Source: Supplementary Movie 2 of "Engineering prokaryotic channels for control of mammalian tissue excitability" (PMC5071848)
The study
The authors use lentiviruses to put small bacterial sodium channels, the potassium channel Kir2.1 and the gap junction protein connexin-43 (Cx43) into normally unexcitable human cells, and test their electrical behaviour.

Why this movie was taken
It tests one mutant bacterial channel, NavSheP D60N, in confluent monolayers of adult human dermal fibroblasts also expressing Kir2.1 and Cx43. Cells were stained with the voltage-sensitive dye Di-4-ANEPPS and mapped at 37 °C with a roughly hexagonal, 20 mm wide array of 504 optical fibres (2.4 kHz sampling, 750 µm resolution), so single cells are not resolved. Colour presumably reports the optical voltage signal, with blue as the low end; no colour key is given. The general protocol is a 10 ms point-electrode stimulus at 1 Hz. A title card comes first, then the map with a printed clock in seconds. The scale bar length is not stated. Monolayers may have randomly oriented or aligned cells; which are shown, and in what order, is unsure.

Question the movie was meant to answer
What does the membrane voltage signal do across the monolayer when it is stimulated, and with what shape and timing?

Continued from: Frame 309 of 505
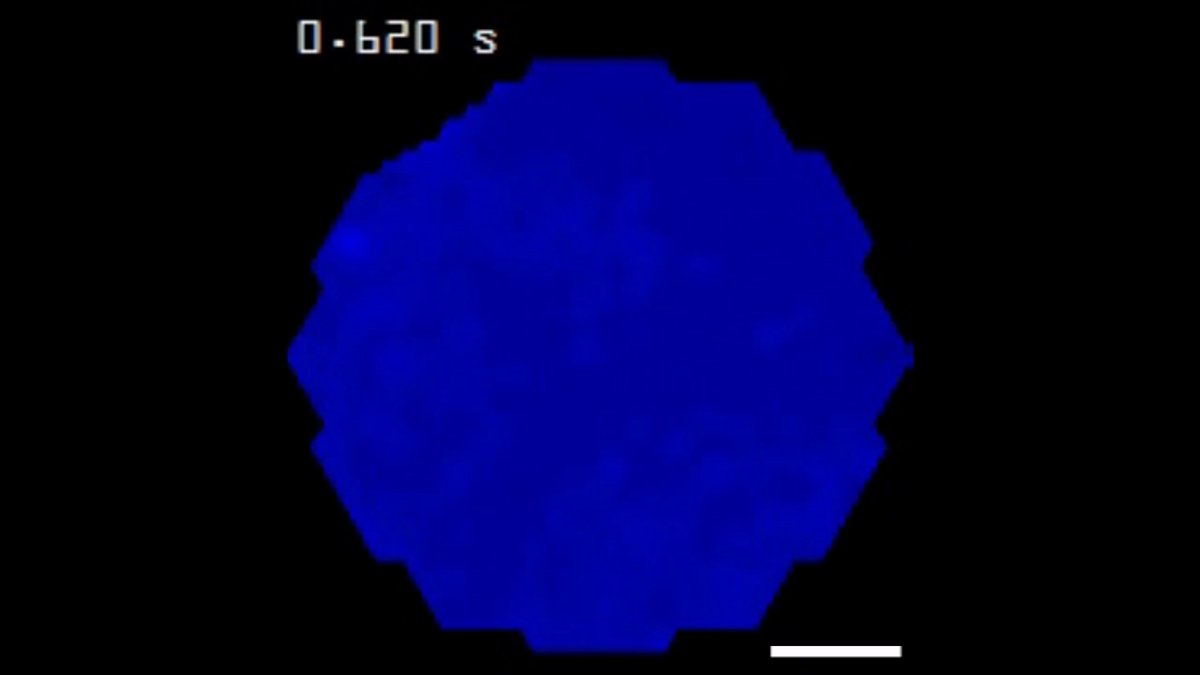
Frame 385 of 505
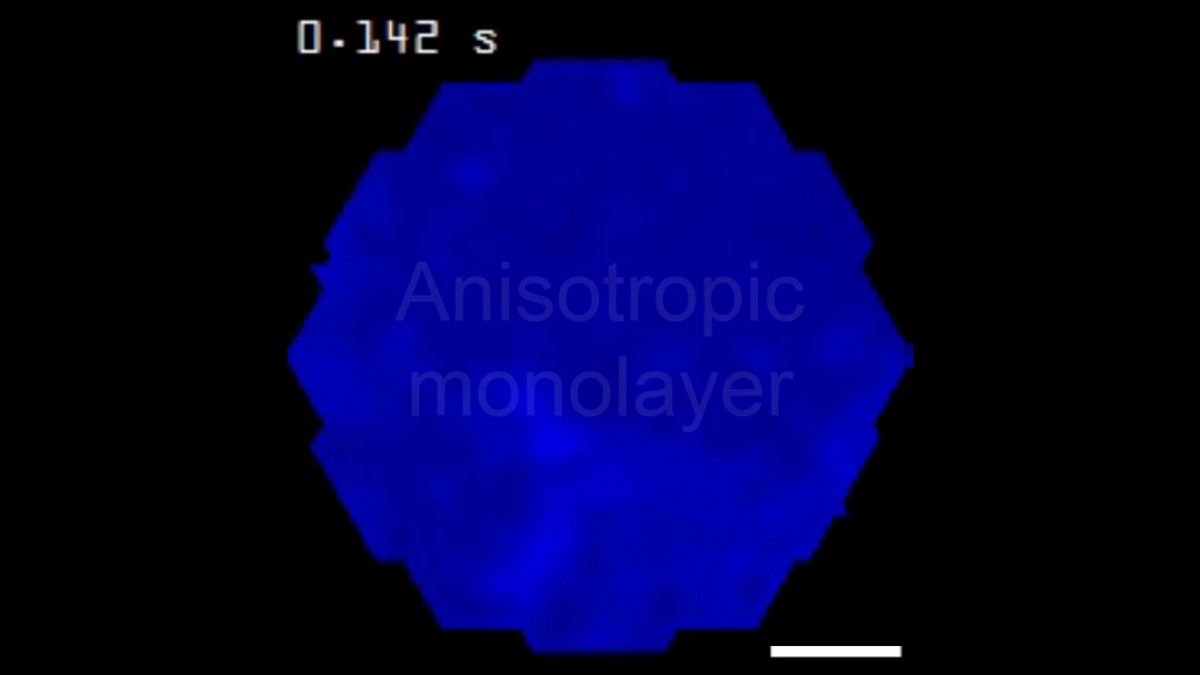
The movie now turns to a second monolayer, labelled anisotropic, so its cells are aligned and nothing here continues from the isotropic one. These fibroblasts are at or near rest at 0.142 s: the voltage signal is low everywhere, with no front, which again fits Kir2.1 holding the coupled cells negative and NavSheP D60N available. A slightly raised patch near the middle, with a fainter streak running toward one margin, could be early depolarization near an electrode. It could equally be baseline noise, as the isotropic map's marginal spot probably was, and the streak does not establish the alignment axis.

Alignment should change conduction more than the channels' own behaviour. Current travelling along elongated cells crosses fewer Cx43 junctions per millimetre than current travelling across them, so a point-stimulated wave should spread as an ellipse, fastest along the cells' long axis. Action potential duration, set mainly by NavSheP D60N and Kir2.1, should change less if expression is similar.

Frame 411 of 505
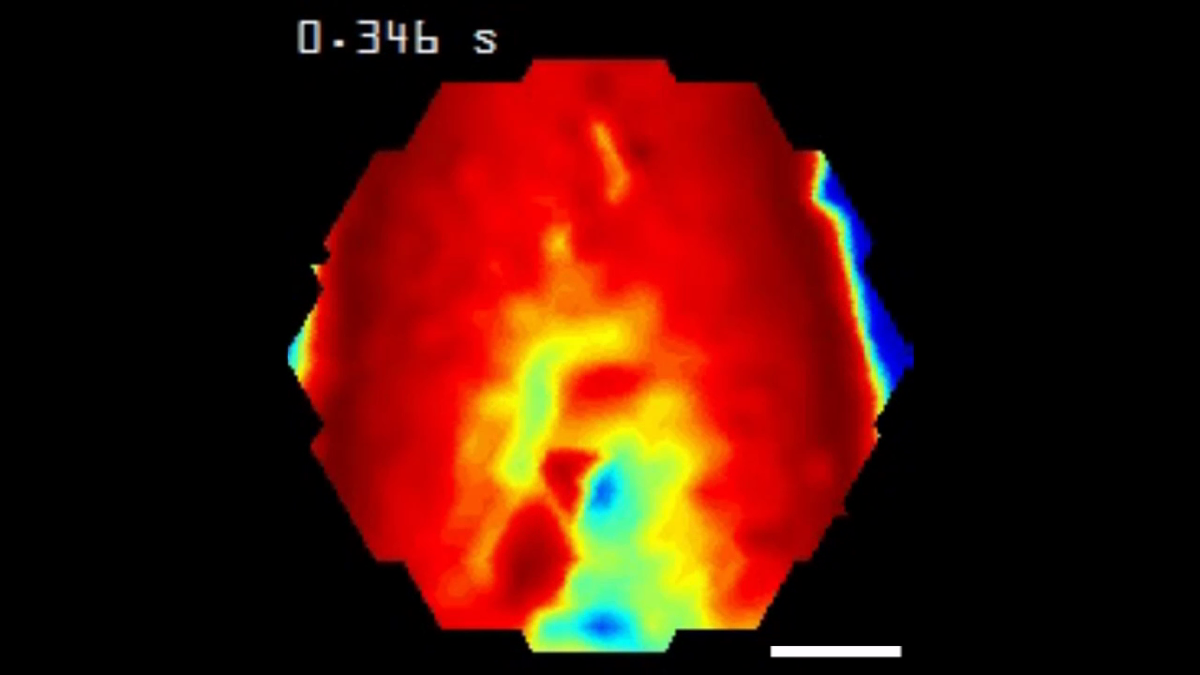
The aligned fibroblasts fire and conduct as an elongated wave, the shape expected when Cx43-coupled cells pass current more easily along their length. Excitation starts inside the map by 0.158 s, presumably at the electrode, and spreads both ways along one axis. If the map is 20 mm wide, the front travels at about 9 to 10 cm/s along the axis and 4 to 5 cm/s across it. Both speeds hold roughly steady, and they bracket the isotropic value of about 8 cm/s. Patchy channel expression would hardly give so smooth an oval; fewer junctions per millimetre along the cells probably do. By 0.346 s only cells on the two flanks remain unexcited.

Near the origin and the nearest margin along the axis the signal is clearly sagging by 0.297 s, and recovery there is patchy, with depolarized islands beside falling cells. Cells just beside the origin take roughly 0.17 s to reach half recovery and that margin nearer 0.13 s, so duration is less uniform than I predicted. Current drain through Cx43 near the margin or uneven NavSheP or Kir2.1 expression could contribute, though noise or site scaling could exaggerate the islands.

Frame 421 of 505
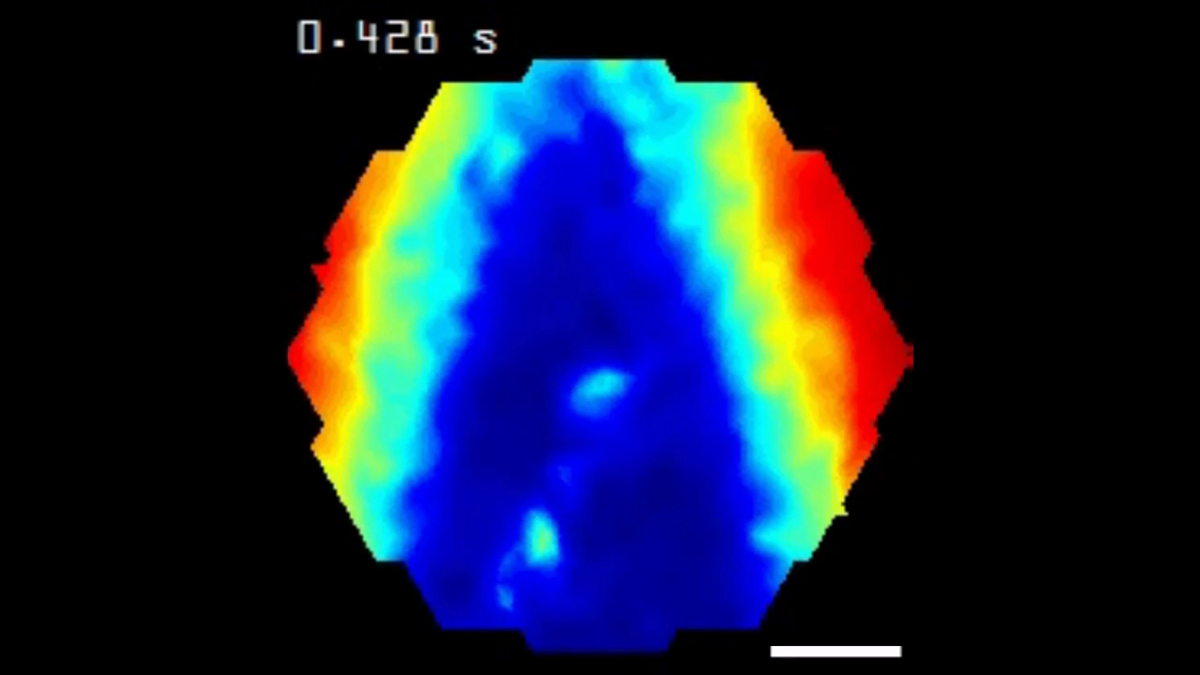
The aligned fibroblasts are now all excited, and recovery follows along the same axis. The front captures the last flank cells between 0.371 and 0.387 s without having slowed, so even slow transverse conduction looks regenerative to the edge; equal peak signal does not show it, since each site seems scaled to its own maximum.

Repolarization then spreads as an arch open toward the margin that recovered early, clearing most of the central strip by 0.428 s while both flanks stay depolarized. Its tip averages very roughly 15 to 17 cm/s along the axis and perhaps 6 to 9 cm/s across it, faster than the front in both directions. Action potentials are therefore shorter in later-excited cells, from about 0.2 s at the origin to 0.14 s toward the far end. Recovered neighbours probably draw current from them through Cx43, as early-to-late shortening in heart tissue is explained (PMC3792354), though channel expression could also vary.

Two late patches, near the origin and toward the early margin, shrink in place over 80 ms, which argues against random noise. Locally prolonged sodium current, weak Kir2.1 or poor coupling could explain them, as could site scaling. Neither re-excites its recovered surroundings.

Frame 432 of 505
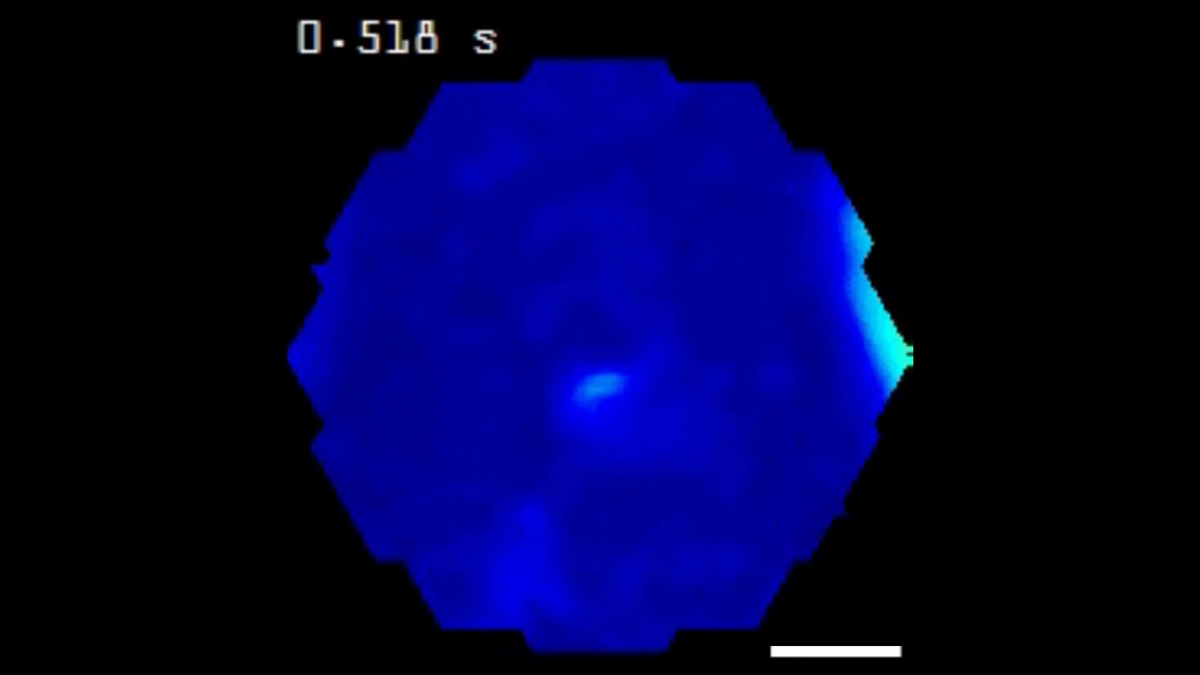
The aligned fibroblasts finish repolarizing, from the long axis outward. Once the recovery arch clears the far end by 0.445 s, two bands nearly parallel to the axis retreat toward the flanks. Near the margin of the later flank the band moves at about 4 to 5 cm/s, close to the transverse front, so duration there changes little with distance. The flank cells also sag in place over tens of milliseconds, fitting waning sodium current as Kir2.1 conductance returns.

One flank recovers roughly 30 to 40 ms before the other, although both lie similarly far from the origin. Its cells also fired 20 to 25 ms earlier, so the time of arrival explains most of the difference; channel expression may account for the rest.

The patch near the origin declines slowly, from about 0.3 of full signal to 0.2, while its surroundings rest. It lies over 2 mm from the patch raised before the wave and itself started at baseline, so a constant recording offset does not explain it. Locally slow recovery is possible, but Cx43 should drain such an isolated depolarization, and the patch sits close to where excitation began, so a disturbance by the electrode is at least as likely.

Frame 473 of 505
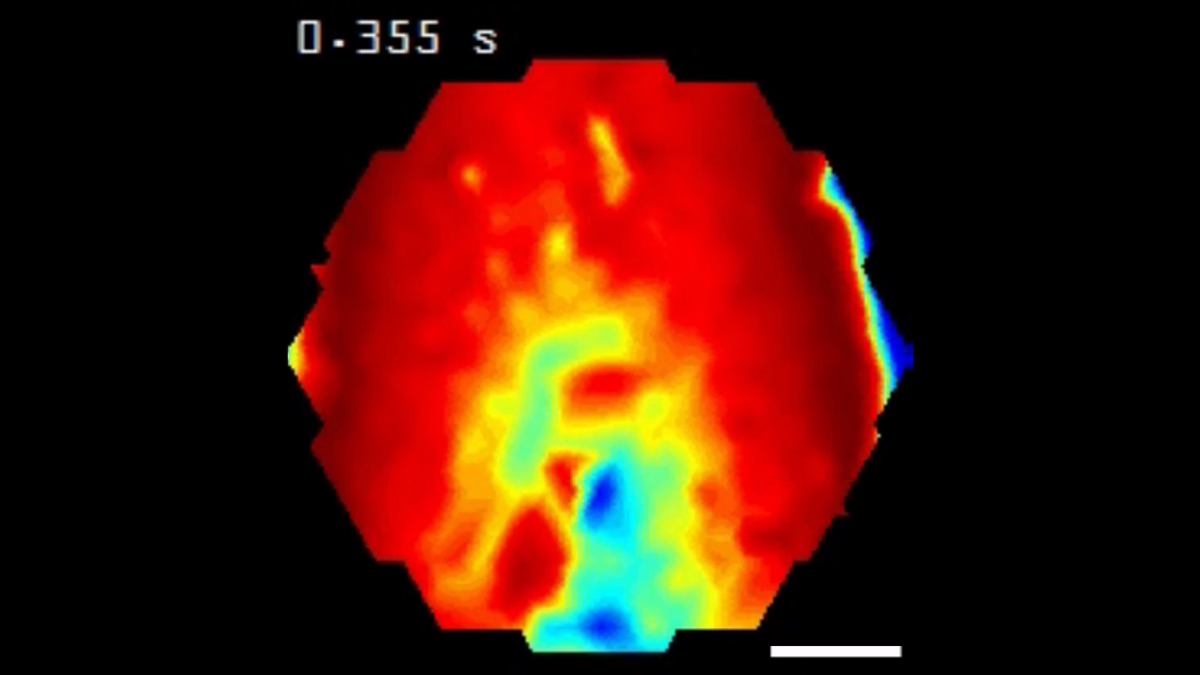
The aligned fibroblasts reach rest by 0.576 s, the late flank recovered and no refiring. The clock then returns to 0.142 s, so the wave that follows is almost certainly a replay, not a second beat.

It again grows as an oval, about 10 cm/s along its axis and 4 to 5 cm/s across. In simple cable theory speed scales with the square root of conductance, so this ratio implies roughly fivefold better axial coupling, reasonable for aligned cells joined by Cx43. Cells near the origin are again clearly sagging by 0.297 s.

The streak toward the near margin rises partly ahead of the front and stays depolarized while its neighbours recover. Before the wave it is raised only at 0.142 s and is gone by 0.150 s, so it marks no lasting difference at rest. Weak Kir2.1 could make cells rise early and recover late. However, the study's aligned monolayer with another channel, NavRosD G217A, shows a late strip between the stimulated area and the same stretch of margin, so the electrode or the recording is the likelier cause.

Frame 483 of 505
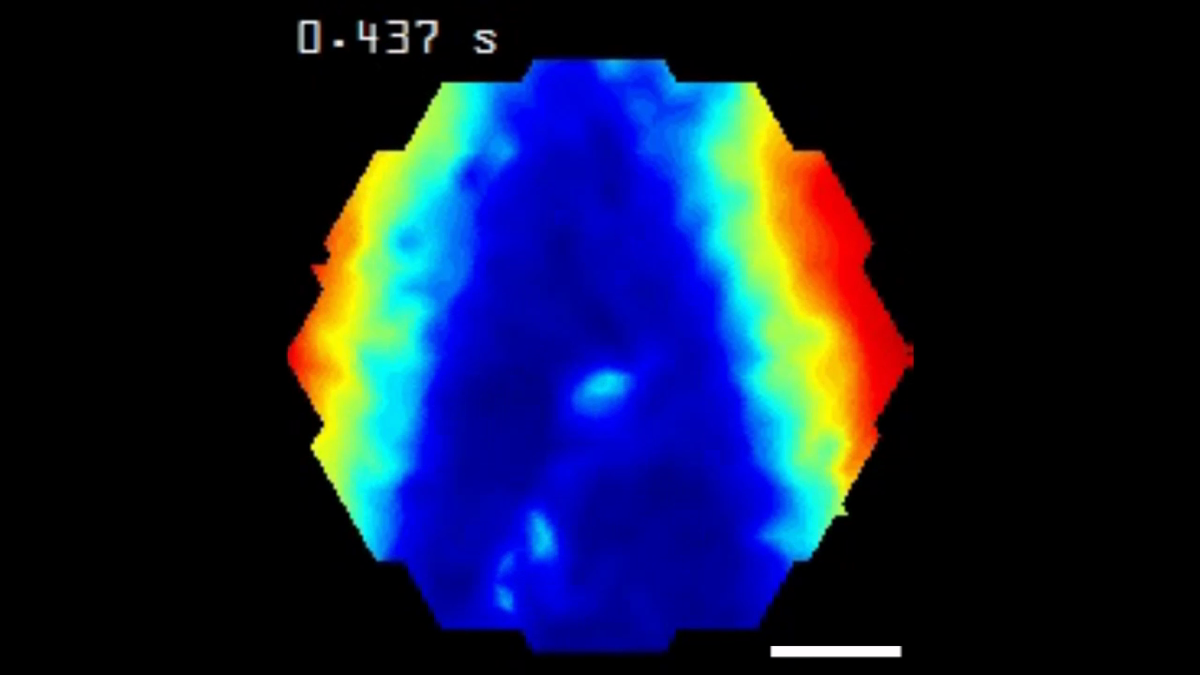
The aligned fibroblasts repolarize in two ways, shown again in replay. Near the early margin and the middle recovery spreads as an arch, whose tip moves at only about 10 cm/s in the middle. The next few millimetres toward the far end then fall almost together: they are half repolarized at about 0.40 s and nearly rested some 20 ms later, with the far margin about 15 ms behind. These cells are probably ending their own action potentials nearly together as sodium current wanes and Kir2.1 conductance returns, with current drain through Cx43 perhaps helping.

The last flank cells fire by about 0.38 s, roughly 20 ms after those opposite, which again accounts for most of their later recovery.

The patch near the origin reaches half recovery some 20 to 30 ms after its neighbours, then lingers near 0.3 of full signal. It stood at baseline before the wave, so this is slow recovery or a disturbance that followed excitation, and the nearby electrode could be responsible.

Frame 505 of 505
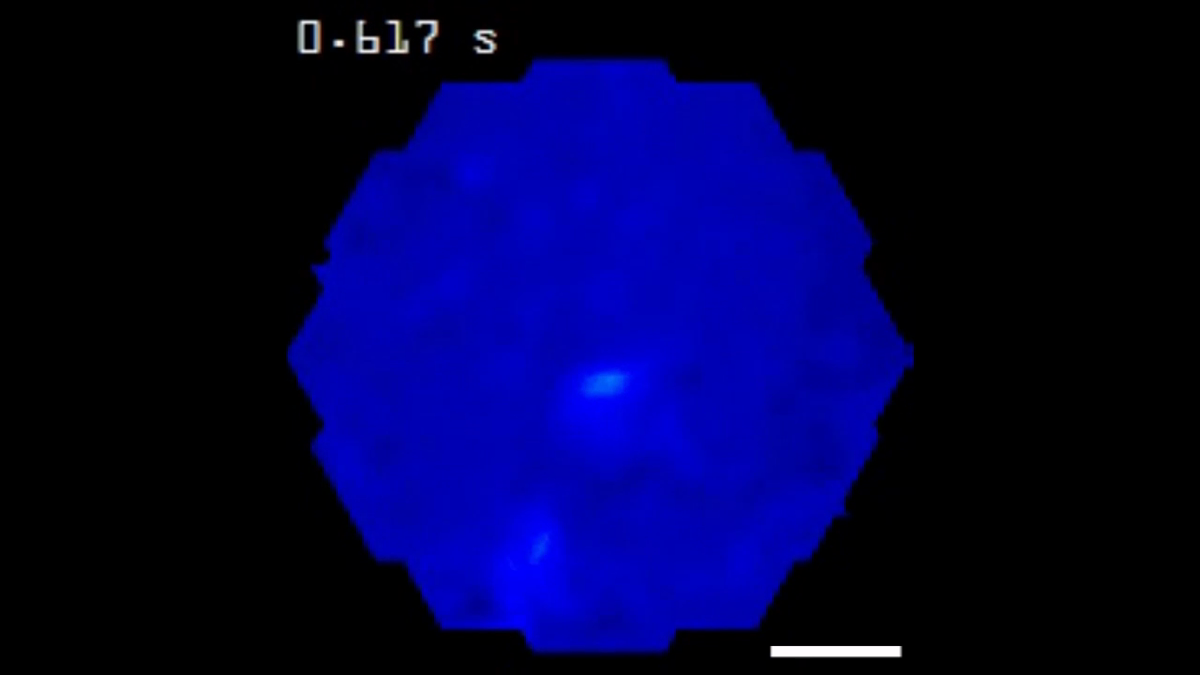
The aligned fibroblasts complete their action potential and stay at rest to the end of the movie, still in replay. On the late flank the recovery band retreats toward the margin at about 4 to 6 cm/s, while the outermost cells fall in place over roughly 0.1 s and reach rest by 0.559 s. This slow decline fits waning NavSheP D60N current giving way to Kir2.1 current, aided by Cx43 drain to recovered neighbours. The opposite flank recovers 30 to 40 ms earlier, mostly because it fired 20 to 25 ms earlier.

The patch near the origin falls slowly, from about a quarter of full signal at 0.469 s to a fifth by 0.51 s, and then holds. A depolarization fixed in place among coupled, resting cells is unlikely, so this late remainder is probably a recording or electrode effect. The streak brightens slightly late, as does the whole background. Recovery from a small afterhyperpolarization is possible, but Kir2.1 leaves little room below rest, so baseline drift is likelier.

No cell refires. The movie shows one conducted action potential per monolayer, and repeat excitability remains untested here.

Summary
Human fibroblasts expressing Kir2.1, NavSheP D60N and Cx43 form a sheet that rests quietly, fires and conducts. From other work, Kir2.1 should hold cells near the potassium potential, NavSheP D60N supply regenerative sodium current and Cx43 pass current to neighbours.

In the isotropic monolayer, cells are quiet at 0.170 s. A wave enters at one margin between 0.178 and 0.186 s, spreads as an arc at about 8 cm/s (assuming a 20 mm map) and excites every mapped region by 0.440 s. Cells stay depolarized about 0.08–0.14 s, least at the far margin, and all are at rest by 0.571 s.

In the aligned monolayer, quiet at 0.142 s, excitation starts inside the map by 0.158 s. It spreads as an oval, 9–10 cm/s along one axis and 4–5 cm/s across it, reaching the last flank by about 0.38 s. Action potentials last about 0.2 s at the origin and 0.13–0.14 s at the edges. Recovery clears most of the central strip by 0.428 s and the later flank by 0.559 s. No cells refire. Each replay shows the same single action potential.

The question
The movie answers clearly for propagation and timing. The voltage signal rises sharply, travels across the whole monolayer without slowing, holds a rounded plateau, sags gradually and returns to rest. Frames 225 and 232 show the isotropic front crossing and complete capture; frame 289 shows recovery following it. Frame 411 shows the aligned oval wave, frame 421 recovery opening along its axis, and frame 505 full rest.

The answer is missing for amplitude: nearly every site reaches the top of the display range, so each seems scaled to its own maximum and fading with distance could not be seen. It is partial for speed, because the scale is assumed. Absolute voltage and stimulus timing are not given. Only one beat per monolayer is shown, and no monolayer lacking one of the proteins.

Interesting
1. Late-excited cells have shorter action potentials, steadily from the origin outward in the aligned monolayer and most strongly at the far margin in the isotropic one. Recovered neighbours may drain current through Cx43; in heart tissue such current shortens action potentials in late-excited cells and at boundaries (PMC3792354). The same trend appears in the study's NavRosD G217A monolayers, which favours drain over chance expression patterns. One isotropic flank and corner are also short, so expression probably varies too. The shortening is fairly certain, the cause less so. Pacing the same monolayer from the opposite side would help: drain should move the short action potentials, expression should not.

2. Axial conduction is about 2.2 times faster than transverse, implying roughly fivefold better axial coupling in simple cable theory. The ratio is fairly secure, the coupling estimate less so. Partial Cx43 block, junction imaging and measured cell shape would test it.

3. In the aligned monolayer a streak toward the near margin rises early and recovers late, and a patch near the origin never quite returns to baseline. Weak local Kir2.1 could explain slow recovery, but the aligned NavRosD G217A monolayer has a late strip toward the same stretch of margin, so the electrode or recording is likelier; confidence is moderate. Remapping after moving the electrode and turning the dish would distinguish them.

